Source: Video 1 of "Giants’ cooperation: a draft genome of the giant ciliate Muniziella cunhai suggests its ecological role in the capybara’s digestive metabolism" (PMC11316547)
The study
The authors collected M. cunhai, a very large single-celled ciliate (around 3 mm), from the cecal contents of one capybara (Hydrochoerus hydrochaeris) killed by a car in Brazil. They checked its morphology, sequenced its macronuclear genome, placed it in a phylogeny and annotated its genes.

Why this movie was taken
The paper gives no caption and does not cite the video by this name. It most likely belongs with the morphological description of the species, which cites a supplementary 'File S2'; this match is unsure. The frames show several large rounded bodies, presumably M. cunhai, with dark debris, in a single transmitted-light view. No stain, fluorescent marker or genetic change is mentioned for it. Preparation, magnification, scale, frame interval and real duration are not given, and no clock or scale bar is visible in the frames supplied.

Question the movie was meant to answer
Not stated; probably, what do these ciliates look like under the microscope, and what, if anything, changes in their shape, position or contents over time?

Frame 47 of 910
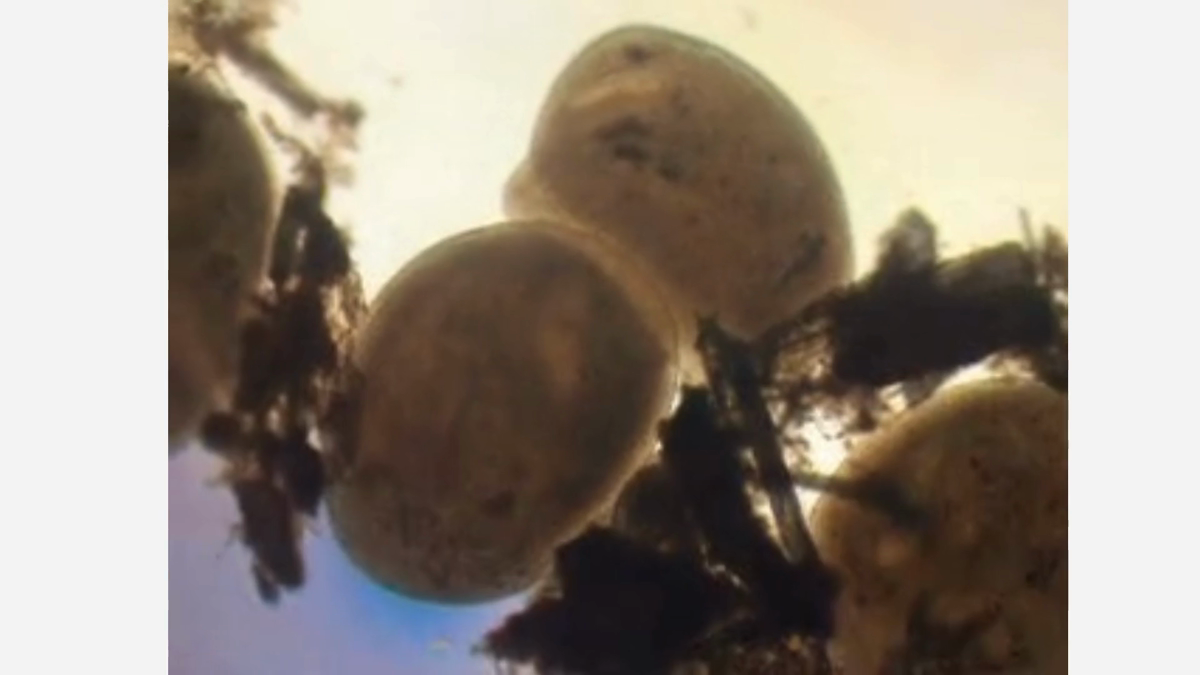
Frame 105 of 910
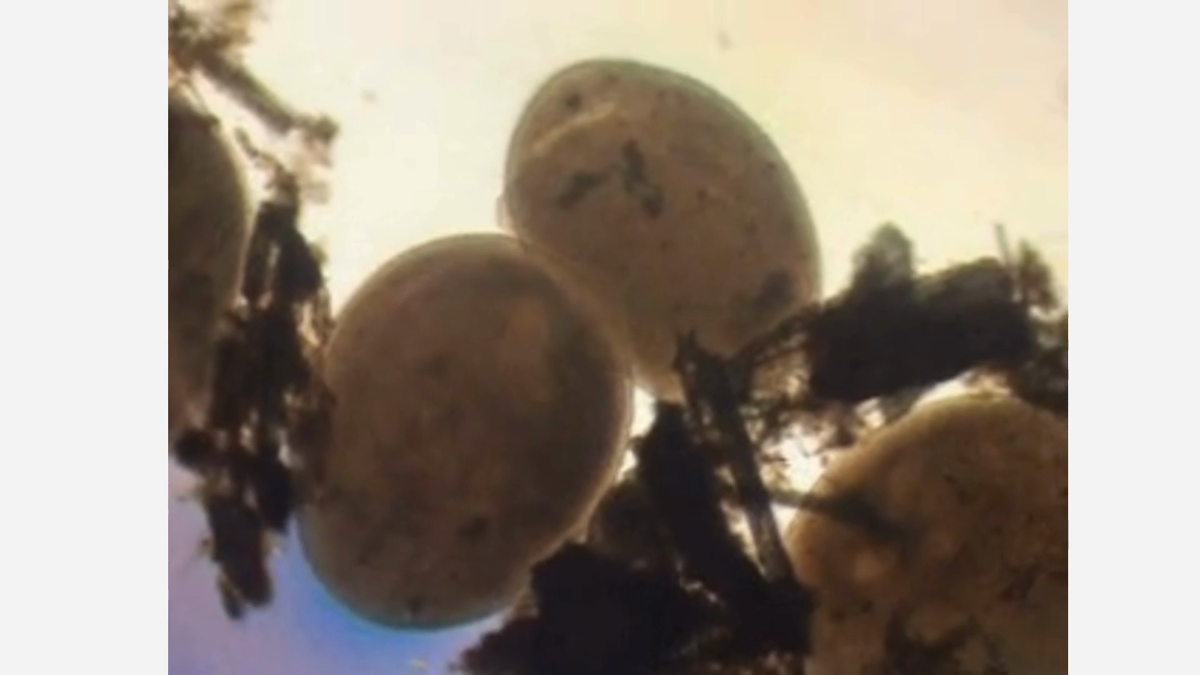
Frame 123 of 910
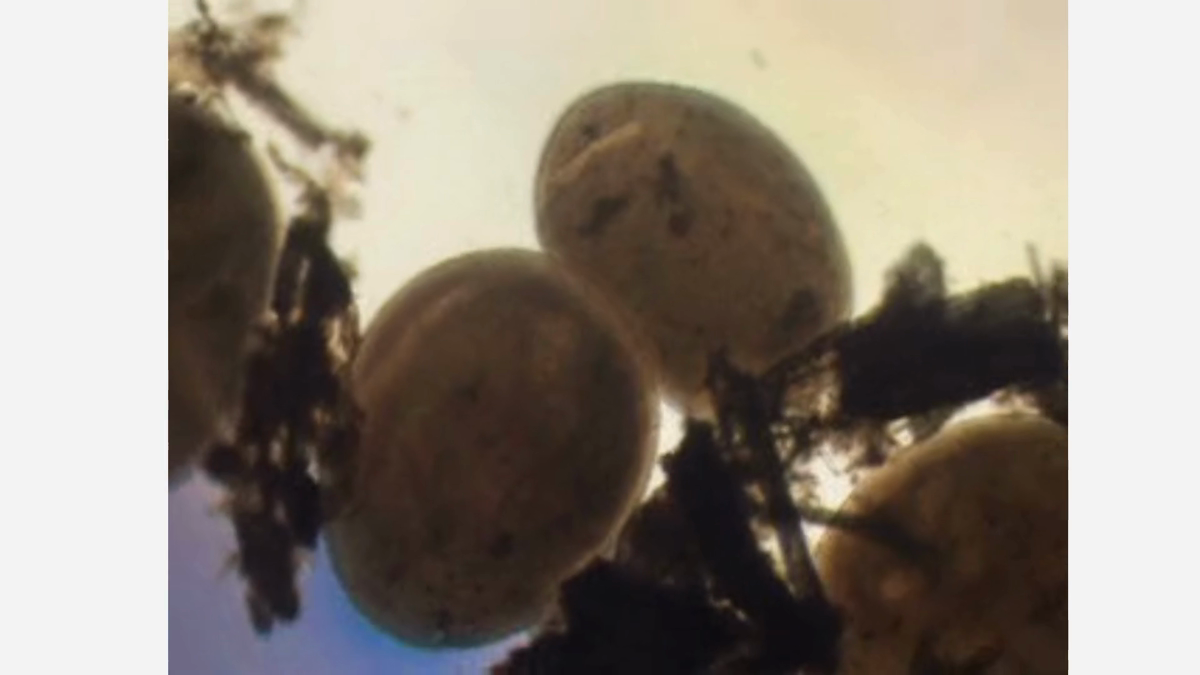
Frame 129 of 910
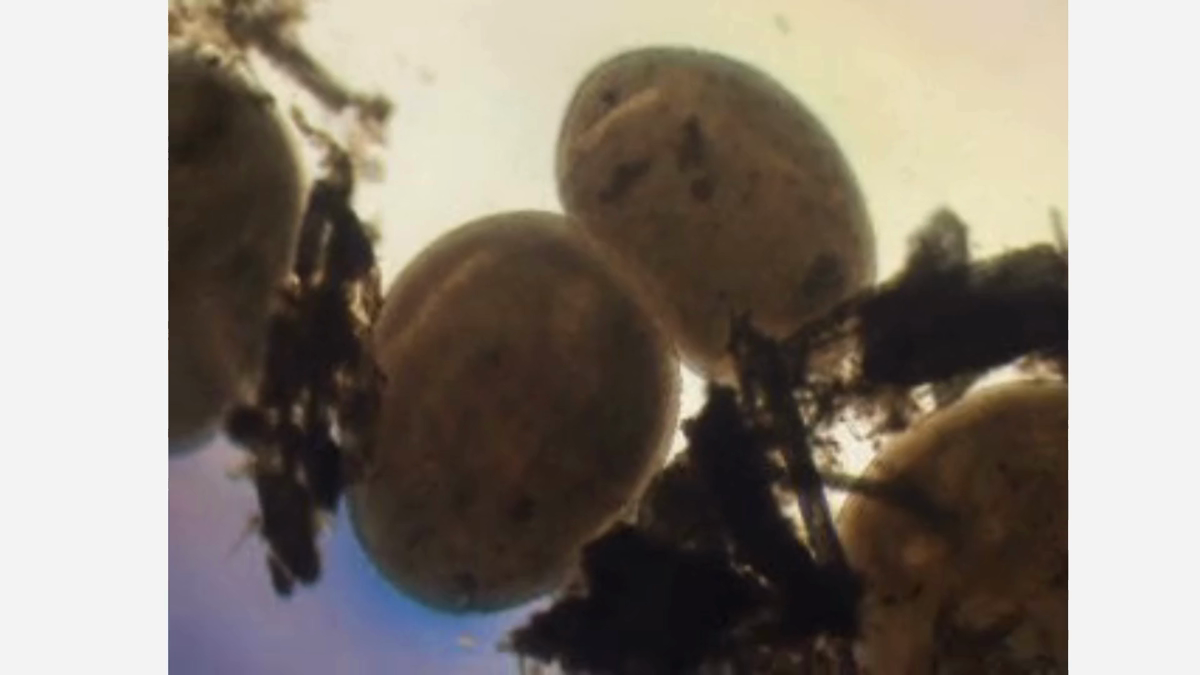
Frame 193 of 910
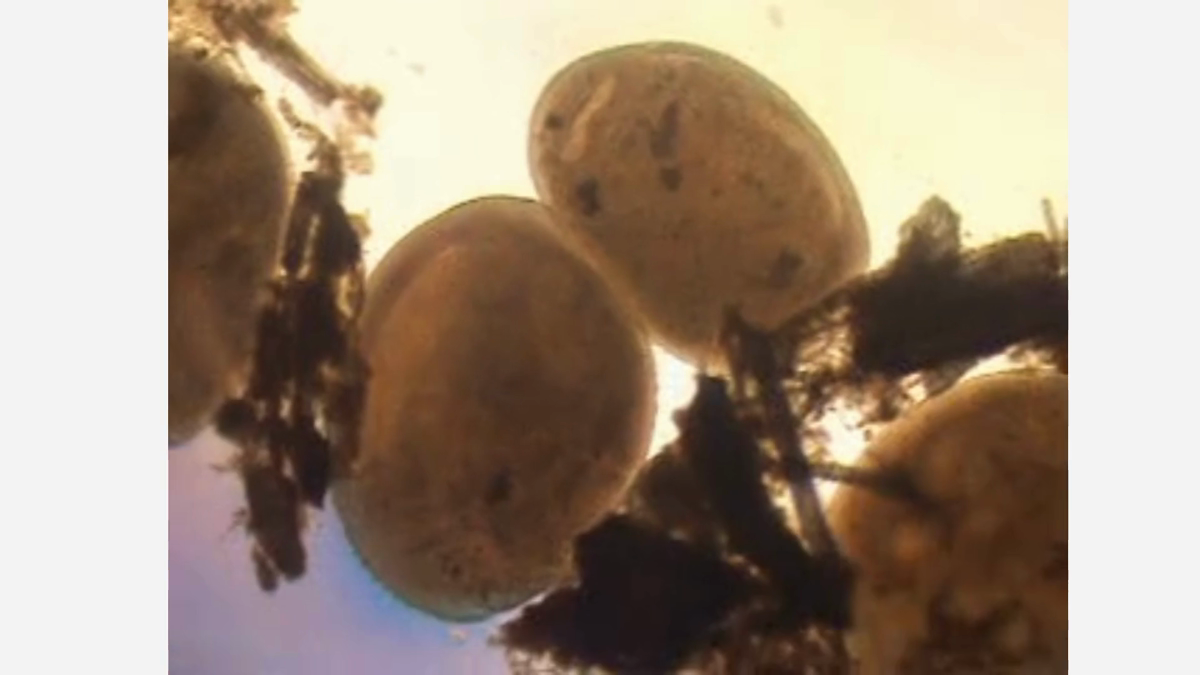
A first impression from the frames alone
Food inclusions do not return to the same arrangement after one turn, although the cortex does. Seen: at matching roll phases the projection and dark spot repeat, but the central inclusions do not. They form a tight oblique cluster near frame 52 but an oblique bar plus a separate arm near 519-521. They form a compact Y near 312 but central pieces plus an arm at the margin near 779. At 442 they are scattered pieces, but at 905-909 a row. Inference: slow endoplasmic flow or slippage moves food relative to the cortex on about the time scale of one roll. Cyclosis of food vacuoles is known in other ciliates. A change of body tilt could contribute.

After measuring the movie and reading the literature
A dark fragment shifts inside a rolling ciliate
In the one giant gut ciliate that could be followed (1 of 1), the front spot and roughly the outline came back after about 430-460 frames of rolling, but one of three dark fragments inside it, probably food, clearly did not, so the contents are not fixed to the cell body.

What could not be tested comes first. Only one cell was followed, for just under two turns; there is no other movie, time base or scale, and no way to see the cause of movement.

Muniziella cunhai is a ciliate millimetres long that holds plant food. One cell, wedged between a neighbour and debris, rolls slowly. The first reader saw that its dark inclusions do not come back to the same arrangement although outline features do. Is that movement inside the cell, or only another angle of view?

After drift removal, three dark fragments, a front spot and a rear mass were followed at 58 time points. A rigid body, free to take any rotation in every frame, fits half turns to 3.7-4.9 px but both turns only to 13.1. Synthetic rigid cells return the noise put in, up to 6 px. Mixing up the two fragments that cross cannot rescue rigidity: all eight labellings give 13.4-15.2. A change of tilt is therefore an unlikely explanation.

What moves? With alignment on the outline alone, at a lag of 458 frames the front spot is back to 8 px while fragment P is 74 px away; P falls to 22 px only at 568. P is also the most displaced of five points in 28 of 28 pairs one turn apart, though these are overlapping views of one event. So 1 of 3 fragments clearly shifts. The other two are 42 and 47 px off, little more than the rear mass at 35 px, and remain undecided.

Several results narrow this. The outline returns only shallowly once the spot and rear mass are left out of the alignment (6.0 px against 8-10), so the deep recurrence first measured overstated it. Leaving P out lowers the misfit to 7.2 px, not to noise, whereas a synthetic cell in which only P lags falls to 2.9. Something else is also not rigid, or is badly located. Leaving out the spot or the rear mass helps too (8.3, 9.6).

That P is food is inferred from the paper's description and a fixed specimen. Endoplasmic flow, known from Paramecium bursaria, is the ordinary explanation; passive slip, settling or squeezing would also serve. The paper parts read do not mention it. What is left as new is small: one case, in one cell of a giant gut ciliate, of a known kind of behaviour. More cells, a clock and fed particles would be needed to go further.

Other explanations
(a) Rigid contents seen at another tilt (about 0.06). For: the pose of the cell differs between turns; the outline recurs only shallowly. Against: every frame had its own free rotation and the fit still failed, while rigid controls passed.
(b) Swapped P/Q labels or overlap errors (about 0.02). Against: all 8 label swaps fail alike, 13.4-15.2, and 12.8 without overlap frames. Centroid error of irregular pieces (about 0.04) is limited by half-turn fits of 3.7-4.9.
(c) D or E also move. For: leaving out D or E lowers the misfit to 8.3 and 9.6, and E is 35 px off at lag 458. D recurs to 8 px there, so E is the more suspect. This would still be internal movement, but not 'food only'.
(d) Passive settling of dense fragments, or deformation by the neighbour and debris, in place of streaming: about 0.45 together; not separable.
(e) Camera drift or exposure: drift removed; the fragments continue across the exposure jump at 291-293.
(f) A dying cell with loosened cytoplasm: not excluded; the host was road-killed (background).

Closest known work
Nearest opened: PMC2131778, rotational microtubule-based cytoplasmic streaming in Paramecium bursaria carrying ingested carmine particles. Same: ingested particles move relative to the cell. Differs: species, size, flow seen directly, drug and pressure tests. PMC11839807 (opened at keywords): digestive vacuoles and single yeasts carried by streaming in attached P. bursaria; same kind of movement, immobilised cell. PMC6974537 (opened at keywords): trichostomatid review; of my keywords only concretion vacuoles and the Fonseca 1939 reference were returned, no streaming. PMC11316547: source paper, no account found. Left as new: only that such a shift occurs in one M. cunhai cell. Fonseca 1939 (live observations) and Batisse could not be read and may mention it.

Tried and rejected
Ellipse body frame: unstable when the projection shows, dropped. D-E-frame outline recurrence: its depth depends on the D-E frame and on an edge apparently caught on debris; replaced by outline-only alignment, where recurrence is shallow. Single-frame outline matching: ambiguous phases, with P only 7 px (881) and 25 px (545) away in two cases; counts against using outline alone as a phase clock. Pale rod, probably the macronucleus, as a fixed landmark: 8.1 alone, 12.0 with P, 9.5 with Q, 9.2 with R; noisy. 'All three fragments lag' and 'P alone moves' were both dropped: the first is not supported by Q and R, the second leaves 7.2 px of misfit against 2.9 in the control. Literature searches found no paper on streaming in Muniziella or Pycnothrix. No speed in um/s: no scale or frame interval.

